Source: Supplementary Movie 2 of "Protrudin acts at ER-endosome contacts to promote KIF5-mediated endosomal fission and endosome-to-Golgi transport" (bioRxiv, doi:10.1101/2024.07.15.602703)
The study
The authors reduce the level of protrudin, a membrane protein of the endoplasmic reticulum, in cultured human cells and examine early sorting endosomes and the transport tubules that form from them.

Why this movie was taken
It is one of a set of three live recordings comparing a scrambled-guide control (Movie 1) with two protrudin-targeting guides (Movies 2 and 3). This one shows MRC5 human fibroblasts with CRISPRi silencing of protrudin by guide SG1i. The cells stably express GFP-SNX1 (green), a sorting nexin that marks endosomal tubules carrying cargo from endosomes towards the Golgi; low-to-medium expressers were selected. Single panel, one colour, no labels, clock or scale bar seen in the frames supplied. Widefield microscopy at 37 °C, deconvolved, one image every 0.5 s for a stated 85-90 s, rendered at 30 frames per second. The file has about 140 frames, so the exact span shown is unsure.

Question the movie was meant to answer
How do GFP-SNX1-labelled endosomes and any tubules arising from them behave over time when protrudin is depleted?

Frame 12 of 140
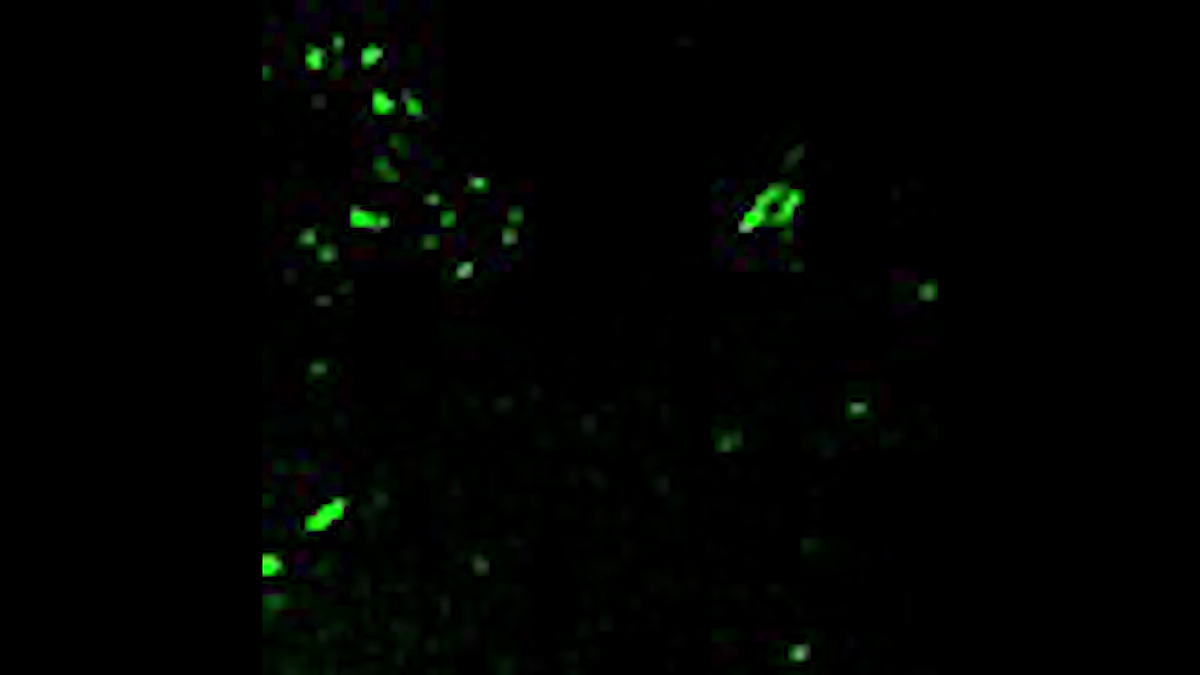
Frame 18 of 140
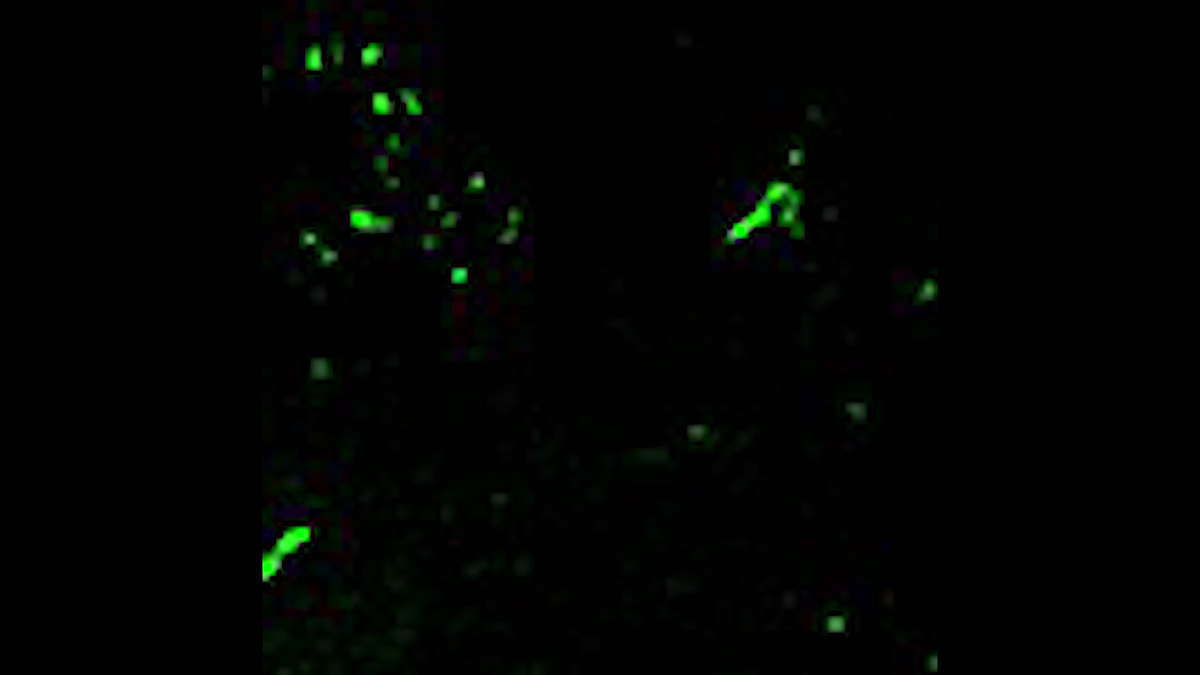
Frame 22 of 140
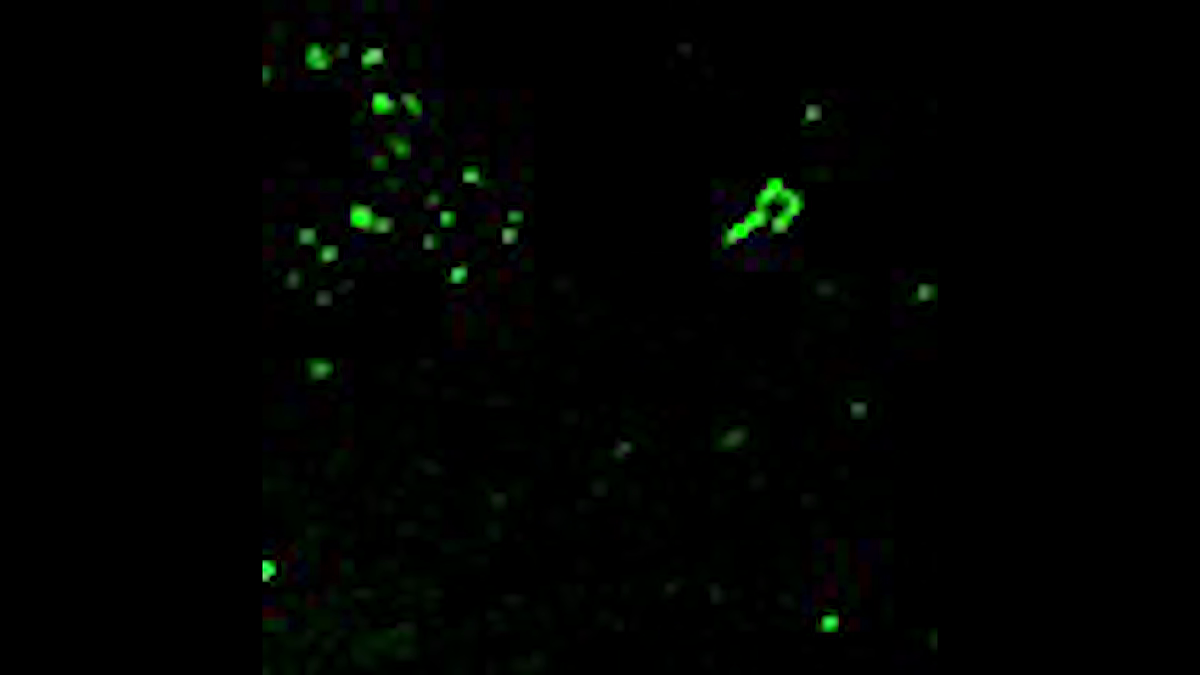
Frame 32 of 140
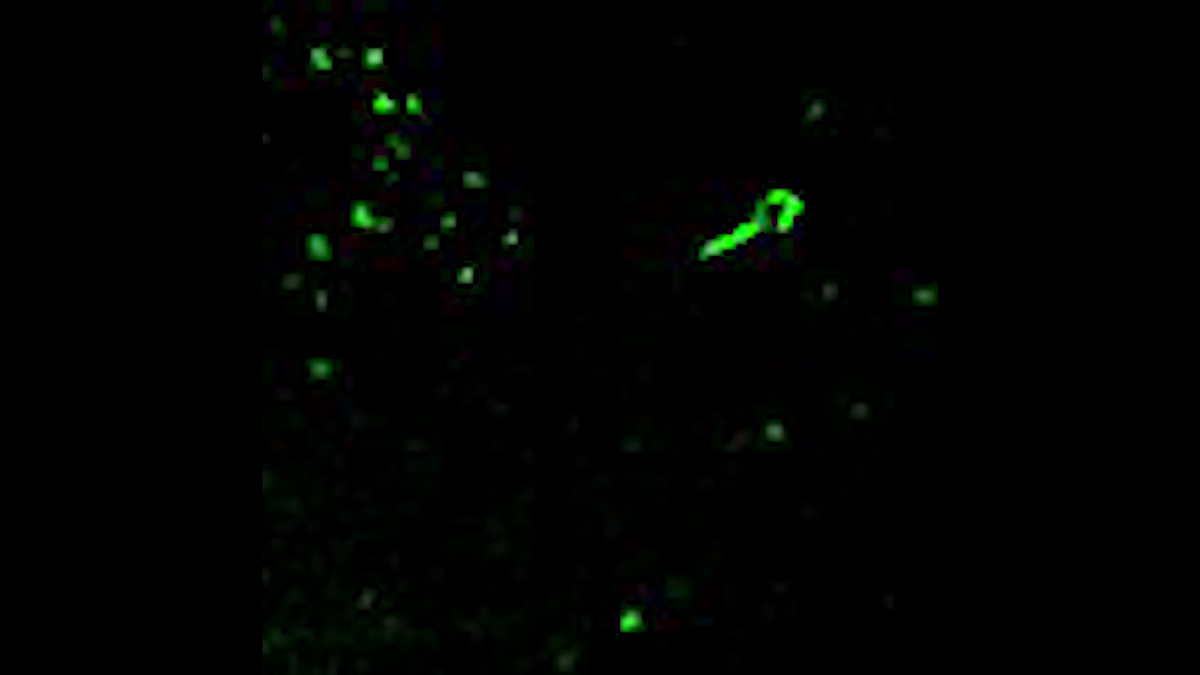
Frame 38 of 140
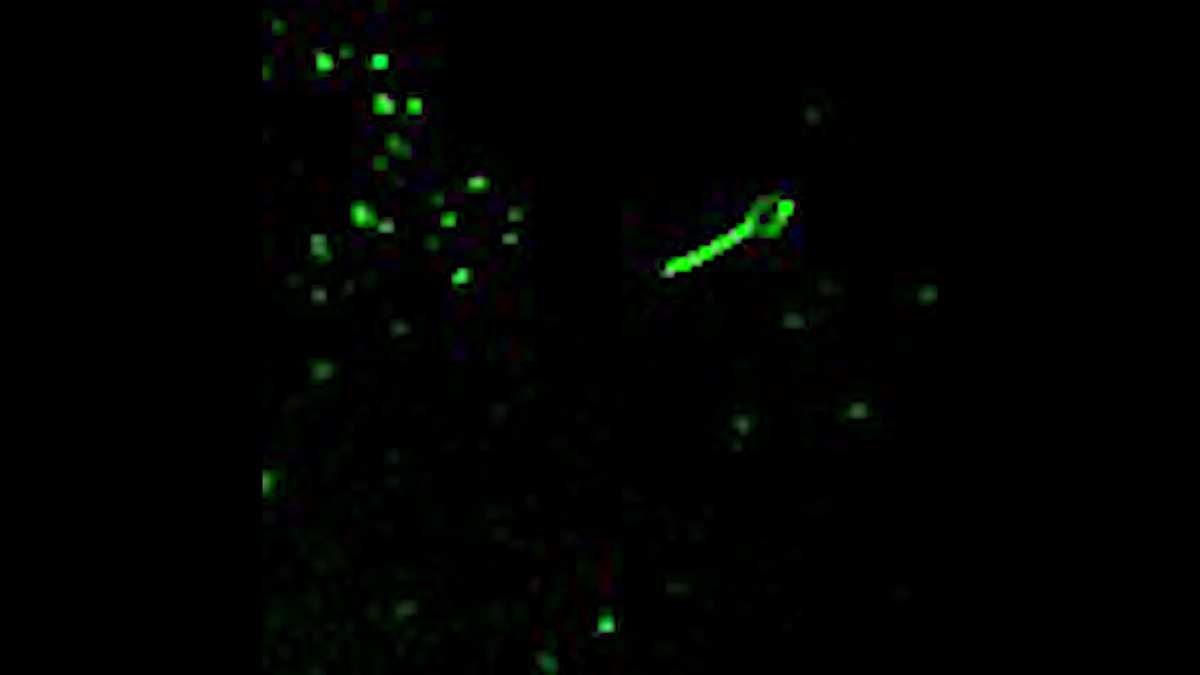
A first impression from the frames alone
One SNX1 tubule stays attached for about 50 s, through bursts, stalls and two recoils, before it is cut near its base. Frames: the regrown stub at about frame 12-16 stays joined until about frame 110, growing far beyond the body's diameter before separating at the base. Established: ER contacts and spastin promote fission of such tubules, and protrudin binds spastin. Inference: protrudin loss may lower the chance of scission per second rather than remove the machinery, so tubules get long because they have more time to grow. One tubule in one cell cannot prove this.

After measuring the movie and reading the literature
One long tubule, cut late at its base
In one cell depleted of protrudin, one membrane tubule appeared to stay joined to its endosome for about a minute, grew to about four micrometres, snapped partly back twice and was then cut at its base; the paper already shows most of this event and reports that such tubules last longer on average.

Endosomes send cargo to the Golgi through SNX1-coated tubules that must be cut off. The first reader noted that one such tubule, in a cell with little protrudin, stayed attached for about 50 s, grew unevenly, recoiled twice and was cut near its base. The tests of cause (many tubules, rescue, ER or motor markers) cannot be run on these movies.

The pixels confirm the sequence, in one tubule of one cell. A nub is present from the start, pauses at about 1.2 um, grows fast to about 3 um by frame 44, then creeps to nearly 5 um from the body centre at frame 89 (rescaled with the Fig. 2D bar). It shortens by about 1.2 um at frames 89-91, regrows, and shortens again at frames 100-102. No fragment appears where I looked and the remainder brightens, so retraction is likelier than loss of the tip, although the tubule loses more signal than the body gains. A gap opens at the base between frames 109 and 110. The neck is dim at frames 76-100, so unbroken attachment there is inferred. Stills in Fig. 2D match frames at about 0.6 s each, so attachment lasted nearer 59 s than 49 s, with an uncertain onset.

The whole sequence repeats in neither of two other movies. The SG5i tubule is longer but collapses after about 27 s, uncut. The one clear control tubule is short and separates in about 13 s, but other control structures could not be classed.

The interpretation is partly supported. Delayed fission is the paper's own conclusion: this very tubule is its SG1i example, and Fig. 2E plots about 17 s in control against 28-30 s after depletion. A base cut in one of two completed depleted tubules shows that cutting can still occur; a lower chance per second is inference. Length is not simply a matter of time: the SG5i tubule grew longer in half the time. The spastin route is untested. Rescue experiments point instead to VAP, KIF5 and lipid binding, the N-terminal region being dispensable; the authors suggest a motor tug-of-war, which these movements fit but do not prove.

The same laboratory had shown in these cells that spastin loss prolongs SNX1 tubules, makes base cuts rarer and collapse commoner (PMC5412567, opened). What remains is the pair of recoils before the cut, which fall after the last published still. With one tubule, that is a lead to count, not a finding; the observation itself is already in the paper.

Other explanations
(1) Unusual but normal long-lived tubule from a large endosome: about 0.25 for this single event; cannot be excluded without control distributions.
(2) Altered motor balance (less KIF5 counter-force, dynein-led pulling) that delays the cut: about 0.5, compatible with delayed fission and favoured by the paper's KIF5-binding rescue and its KIF5/dynein figure (caption only); no motor is visible in this movie.
(3) Loss of spastin recruitment as the main cause, the first reader's idea: about 0.15. Protrudin binds spastin (paper's Discussion), but the movie has no spastin signal, and mutants lacking the N-terminal 1-208 or the hydrophobic domains rescue tubulation whereas VAP-, KIF5- and lipid-binding mutants do not. Spastin binding of these mutants was not tested in the passages I read.
(4) The recoils are tip fission: about 0.15; no fragment and a brighter remainder argue against, the unbalanced signal loss argues for.
(5) Brief detachment and rejoining during the dim-neck frames 76-100: about 0.1.
(6) Focus change or splice: below 0.05.

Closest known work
PMC5412567 (opened in passages), Allison et al. 2017, the nearest: GFP-SNX1 tubules in MRC5 cells lacking spastin last longer; fates classed as base fission, fission elsewhere or collapse; base fission rarer, the others commoner; tubules of each fate last longer. Same: marker, cell type, prolonged attachment before base fission. Different: spastin, not protrudin. Left as new: only the two partial recoils before the cut, not mentioned in the passages read, n = 1.
PMC7156633 (not opened, search abstract): kinesin-1 regulates scission of early endosome tubulations in dendritic cells.
PMC9274145 (not opened, search abstract): coronin 1C, actin, ER contact and bud fission.
PMC7320071 (not opened, search abstract): spastin loss and protrudin-dependent protrusions; different phenotype.

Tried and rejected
Tip fission as cause of the recoils: disfavoured but not excluded, since the signal balance does not close. Splice or duplicated frames in the main movie: none found; the control movie has one jump at frames 20-21. Body-to-tubule intensity transfer as proof of coat movement: not relied on (saturation, bleaching, body drift). Progressive neck narrowing before the cut: the base already dips to 57-120 from about frame 76 with no steady trend. First scale (0.023 um per pixel) rejected because the figure panel is wider than the movie field. Control durations by segmentation: too coarse and ambiguous for a distribution. A check failed (import error); a check found no direct match.

